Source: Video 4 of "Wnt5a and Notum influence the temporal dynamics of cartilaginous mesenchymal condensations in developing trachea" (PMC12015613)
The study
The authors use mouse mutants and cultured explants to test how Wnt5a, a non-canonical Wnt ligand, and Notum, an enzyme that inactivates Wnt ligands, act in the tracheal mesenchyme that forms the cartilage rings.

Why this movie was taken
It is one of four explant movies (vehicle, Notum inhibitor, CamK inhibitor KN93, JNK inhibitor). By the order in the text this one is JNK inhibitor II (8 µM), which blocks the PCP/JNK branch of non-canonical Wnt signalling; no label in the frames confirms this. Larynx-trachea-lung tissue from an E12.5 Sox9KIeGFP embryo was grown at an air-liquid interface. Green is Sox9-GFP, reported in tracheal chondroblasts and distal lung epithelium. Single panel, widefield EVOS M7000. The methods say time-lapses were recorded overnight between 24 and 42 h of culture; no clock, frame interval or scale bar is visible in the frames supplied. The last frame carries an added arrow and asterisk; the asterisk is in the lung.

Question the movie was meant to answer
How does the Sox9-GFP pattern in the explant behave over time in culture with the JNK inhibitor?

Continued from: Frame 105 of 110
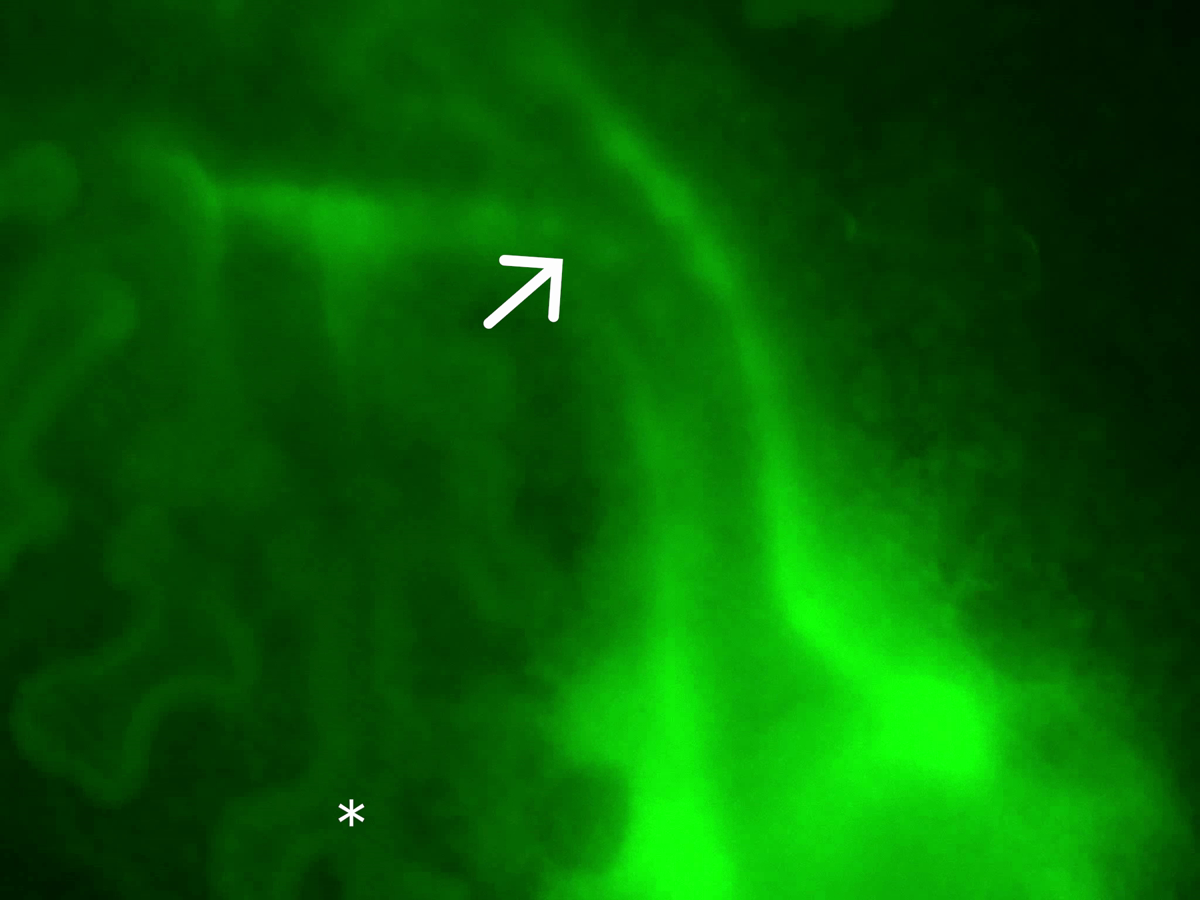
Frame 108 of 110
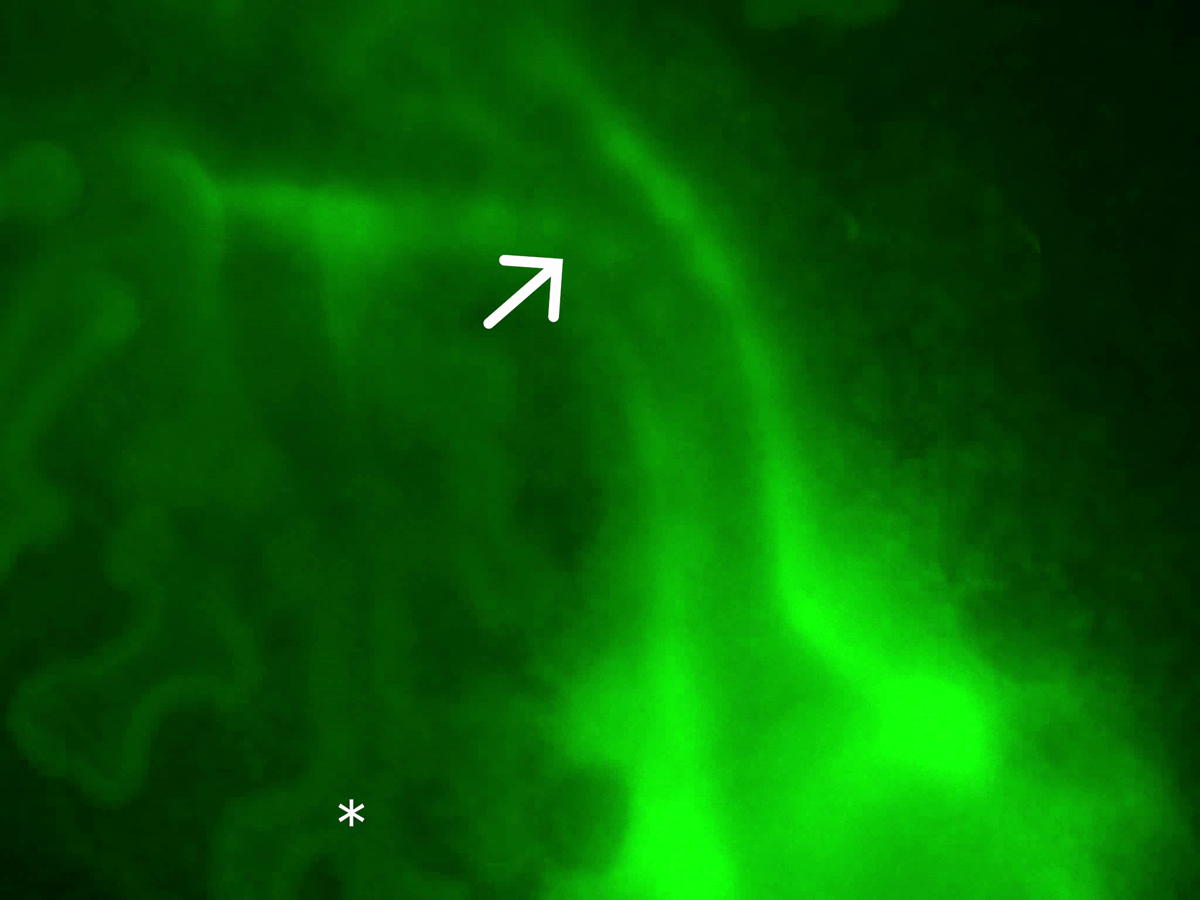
The explant did not visibly change over this short stretch, and little change was to be expected because the movie advances by only one new image here. The chondroblasts keep their row of Sox9-GFP knots at the bronchial junction, the beaded long band opposite, the smooth bands along the tracheal shaft and the saturated laryngeal region. The boot-shaped lung bud holds its flared tip, its bowed wall and the faint dip between its corners.

This stillness therefore says nothing about whether condensation or epithelial folding has stopped. Across the movie, Sox9-expressing mesenchyme brightened and, beside the bronchi, resolved from a faintly uneven stripe into spaced condensations, while one lung tip divided and another flared. If JNK is inhibited, that branch is not needed for chondroblasts to gather here or for epithelium to branch; the pattern fits the opposite idea, that JNK signalling normally delays condensation, though one explant cannot prove it.

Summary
Chondroblasts in the tracheal mesenchyme normally arise as continuous Sox9-positive stripes, which condense into spaced segments that become cartilage rings. In this explant, probably treated with JNK inhibitor II, that condensation began beside the bronchial junction while the tracheal shaft stayed smooth. The frames show no clock, and each image is held for about three frames (33 distinct images in 110), so I time events by frame.

At frame 1, two Sox9-GFP bands flanked the trachea and continued toward the bronchi, with only faint unevenness near the junction. A small knot was discernible by frame 15 and was marked by the authors' arrow from about frame 28. Three knots lay in a row by frame 45, a fourth appeared around frame 61, and all were clearer by 89–108. The long band opposite became beaded in parallel. The bands brightened throughout, and the probable laryngeal primordium enlarged until it saturated.

The lung epithelium changed strongly too. The tip beside the asterisk was lobed by frame 15 and divided into two daughters with an open cleft by 61. A neighbouring bud narrowed behind its tip by 15–31, gained a shoulder at 61 and flared into a boot shape by 89–108. The tissue therefore stayed alive and kept branching.

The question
The Sox9-GFP pattern brightens and, near the bronchial junction, resolves into spaced condensations. Compare frames 1, 31, 61, 89 and 108: the same knots persist, move with the tissue and gain contrast, by roughly one half to three quarters over the movie, while the bands' apparent width hardly changes. The gaps keep some Sox9-GFP, and complete rings are not seen.

The movie answers the descriptive question well and the causal one partly. The legend states that JNK inhibition causes earlier condensation than in controls without toxicity. The vehicle movie also develops spaced thickenings on a bronchial band, and its arrow appears later, at about frame 41. That is consistent with earlier condensation, but faint swellings are present early in the vehicle too. With one explant each and no clock, the movies alone do not establish the difference. The movie does argue against JNK being required for chondroblasts to gather.

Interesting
First, condensation is regional: knots form at the junction while the shaft shows none. The vehicle and the movie assigned to CamK inhibition also bead along a bronchial band. Segmentation may start there, or thicker tissue and laryngeal glow may hide it elsewhere. The knots are clear; their absence from the shaft is less certain. Confocal stacks and nuclear density measurements would test this.

Second, blocking JNK might speed condensation by releasing a brake on cell gathering. In other work, loss of Wnt5a or its receptor Ror2 gives a shorter trachea with fewer rings (PMC9094403), so timing, spacing and length may be linked. Onset and spacing measured in several clocked explants per treatment, with washout, would test this.

Third, the trachea bows away from the lung by more than half a band-width while the probable laryngeal primordium shifts much less, so the bend between them sharpens (frames 1, 61, 108). Lung expansion might push the airway, or the trachea might lengthen against a fixed end. I am fairly sure of the displacement, but not its cause. Cell tracking with the lung removed would separate these.

Fourth, the boot-shaped bud moves outward both at one tip corner and at the wall behind, with only a faint dip between its corners by frame 108. It could be slow tip splitting with a side bulge, or constrained buckling. Longer three-dimensional imaging with epithelial and smooth-muscle markers would help.

